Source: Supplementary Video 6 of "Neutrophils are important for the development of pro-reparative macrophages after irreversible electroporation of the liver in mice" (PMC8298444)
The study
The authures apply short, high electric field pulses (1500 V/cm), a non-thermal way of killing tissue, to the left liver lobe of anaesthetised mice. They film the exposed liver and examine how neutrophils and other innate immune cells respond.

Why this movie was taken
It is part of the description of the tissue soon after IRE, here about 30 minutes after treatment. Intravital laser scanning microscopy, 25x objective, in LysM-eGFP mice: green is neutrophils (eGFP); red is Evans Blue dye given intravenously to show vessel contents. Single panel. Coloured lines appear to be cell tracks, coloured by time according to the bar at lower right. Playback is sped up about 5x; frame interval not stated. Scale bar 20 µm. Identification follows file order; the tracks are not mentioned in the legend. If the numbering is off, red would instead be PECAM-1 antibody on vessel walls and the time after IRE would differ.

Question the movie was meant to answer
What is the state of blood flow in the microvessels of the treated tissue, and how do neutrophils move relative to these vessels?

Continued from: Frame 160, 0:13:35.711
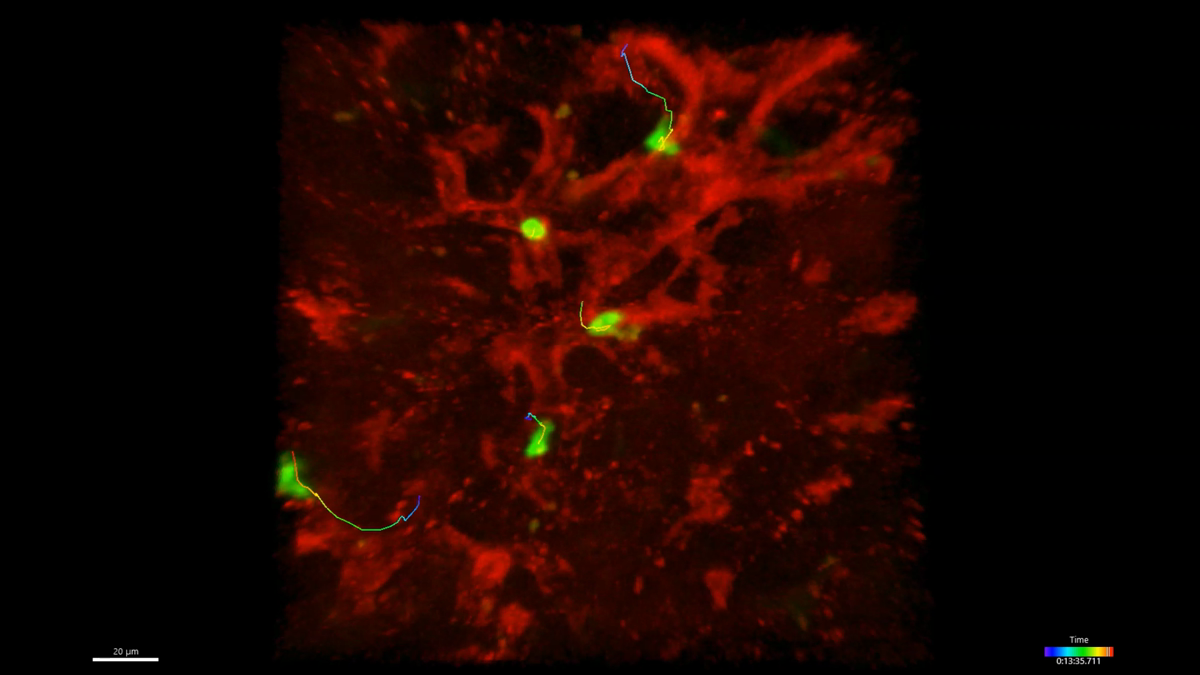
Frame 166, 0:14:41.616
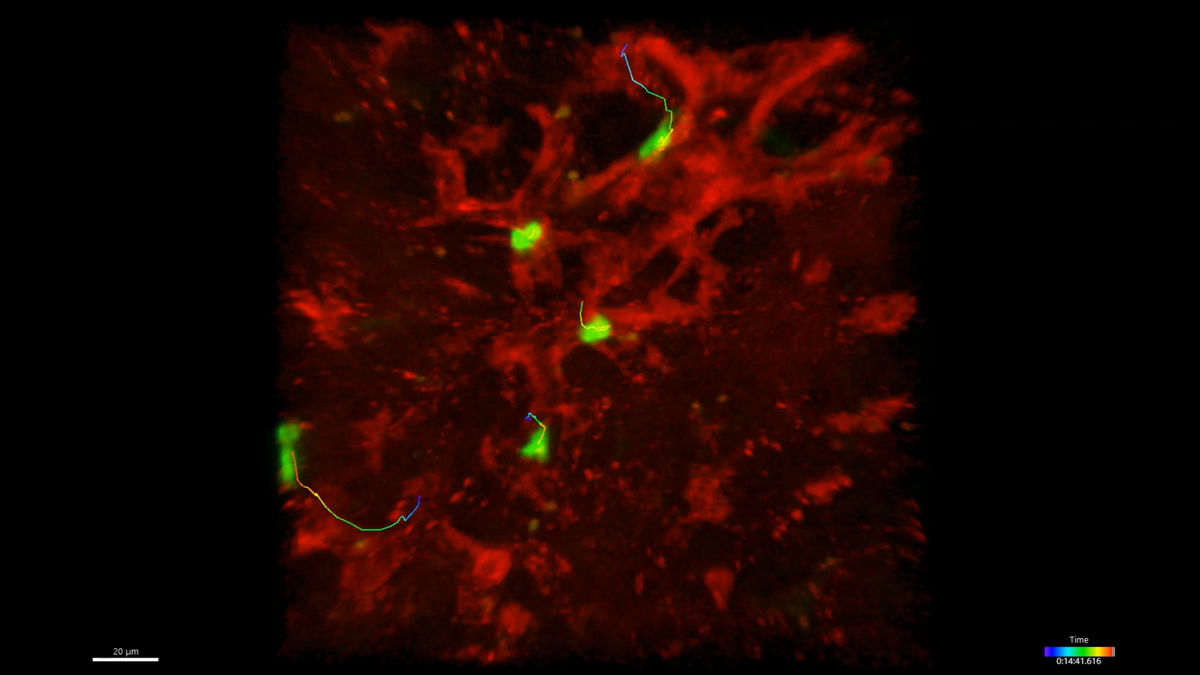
The fifth neutrophil breaks symmetry and starts to crawl, the same event as on the first pass: its round body bulges to one side, then becomes two-lobed as its centre shifts about 3 µm. Actin-driven protrusion is the likely cause.

The fourth neutrophil first loses most of its dim extension while its body barely moves, then draws back 2–3 µm and compacts. That order supports an abandoned front, though a retracting tail is not excluded. The irregular cell extends steadily along the field's border, about 4–5 µm per 33 seconds, while its rear lags; its two-lobed form may be partly created by clipping at the edge of the imaged volume. The committed cell broadens at its leading end, then sends out a side protrusion with little displacement. The third stretches beside a dye-filled channel, mostly in the first step.

The Evans Blue segment near the fifth cell keeps its brightness, and the layout does not change over this minute; flow remains unmeasured.

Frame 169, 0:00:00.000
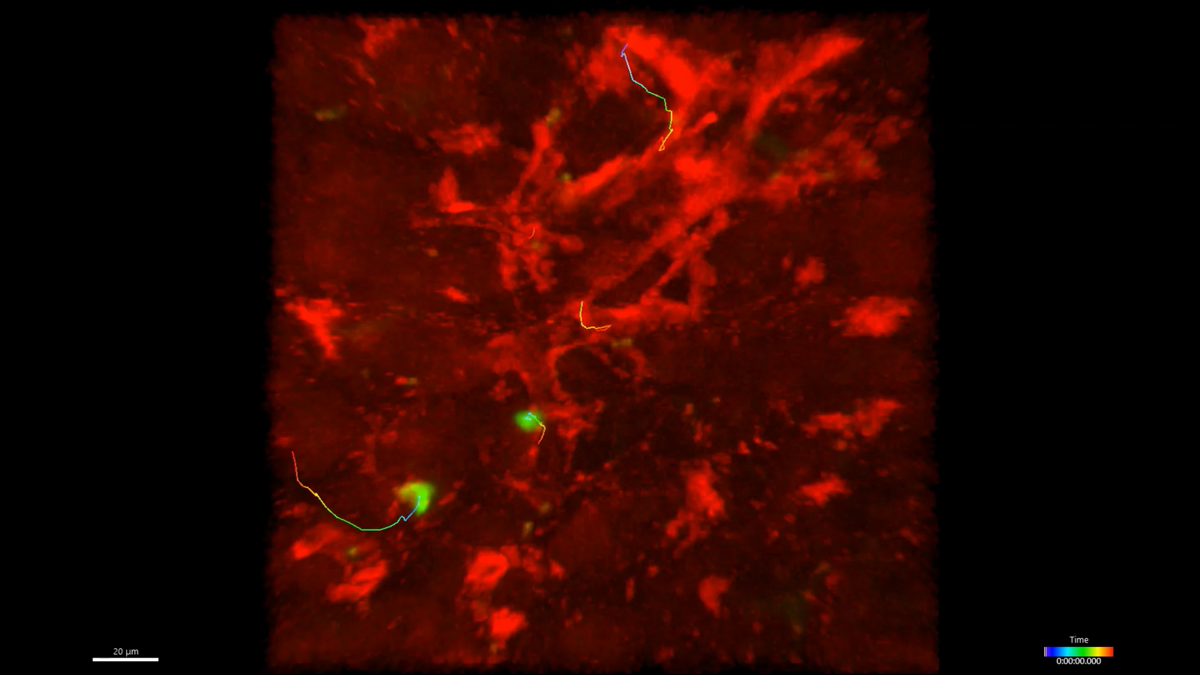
The clock has returned to zero for a second replay, so the loss of three neutrophils and the brighter Evans Blue are not tissue responses. Comparing the two ends again shows that the vessel contents do change slowly.

By the end, near where the fifth neutrophil emerges, separate dye fragments have become a smoother, curved channel joining neighbouring branches. The joining segment goes from about 70% of the main trunk's brightness at 4:56 to about 95% at 14:41, gaining signal while the trunk loses it. Bleaching can explain the general dimming, which affects channels and isolated patches alike, but would not make one segment brighter. The tissue drifts sideways by only about 2 µm and one weak LysM-eGFP cell near the network keeps its brightness, which argues against a large depth shift, though a few micrometres could reveal another part of a vessel. Plasma entry, dye binding to damaged walls or packed red cells moving away are other possibilities.

All three late arrivals end beside this network, whereas the irregular neutrophil travels away from its bright channels, partly along the rim of a dimly dyed arch. Crawling is well supported; neither stopped nor continuing flow is measured.

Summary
Liver sinusoids normally form a connected mesh that carries blood and neutrophils. About 30 minutes after IRE, Evans Blue shows a branching network plus isolated, ragged patches. Untreated liver in the same study, labelled for PECAM-1, is at least as patchy, so the gaps alone are not evidence of blocked vessels.

Two LysM-eGFP neutrophils begin arrested (0:00–1:05). A third enters at the field's edge around 1:38, probes, then crawls inward by 4:56. The irregular neutrophil starts to migrate after 3:17, averages about 6 µm per minute from 7:39 to 10:20 and ends some 40 µm from its start. The rounded one probes for about 10 minutes before committing. A fourth emerges at about 8:12. A fifth shows first as weak signal in a dyed limb from 9:49, then as a bright spot at the branch above it by 11:58. Neutrophils extend, pause, reverse and turn individually, as expected for actin-driven crawling.

The dye dims throughout, as it does in untreated liver, so mostly by bleaching. The main branches persist, but near the fifth cell two of them become joined between 4:56 and 14:41. The clock then restarts, so later passes are replays.

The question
The movie answers this partly. The legend describes the microvasculature as patent and perfused; nothing here contradicts that, but these volumes, 33 seconds apart, cannot show it. They cannot resolve passing blood cells, and steady flow would look like stagnant plasma. The joining of dye segments, while the main trunk dims, is compatible with plasma entering a channel.

Neutrophil movement is clearer: cells crawl slowly, in different directions, beside bright channels (third cell, 4:56–10:20) and away from them (irregular cell, 7:39–13:35). The irregular cell's route follows the rim of a dimly dyed arch for part of the way, so it does not prove crawling without a vessel, and dependence on flow is not tested. The projection cannot show whether cells are inside or outside vessels, including undyed sinusoids. One branch has two bright edges and a darker core: packed red cells in plasma or a wall label would both do this. If the label were PECAM-1, the gaps would concern endothelium instead.

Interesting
1. A dye segment gains brightness, from about 70% to 95% of the main trunk, and joins two branches. This could be plasma entry, dye binding to damaged walls or movement of packed red cells; a depth shift also remains possible. Confidence is moderate that the pattern changes, low on cause. Inject a second, differently labelled dextran during imaging and line-scan labelled red cells.

2. Late neutrophils appear as small spots beside the dye network and enlarge, and the fifth is preceded for over a minute by weak signal in the limb below. They may be climbing from deeper sinusoids or crossing the vessel wall. Confidence is high for gradual emergence, low for route. Label endothelium together with plasma, examine single optical sections and block integrins.

3. The irregular neutrophil repeatedly becomes two-lobed, its front advancing before its rear follows. Slow tail release or a tight passage could cause this in damaged tissue. Confidence is high for the stretching, low for mechanism. Image faster, compare untreated liver, and inhibit myosin or block integrins.

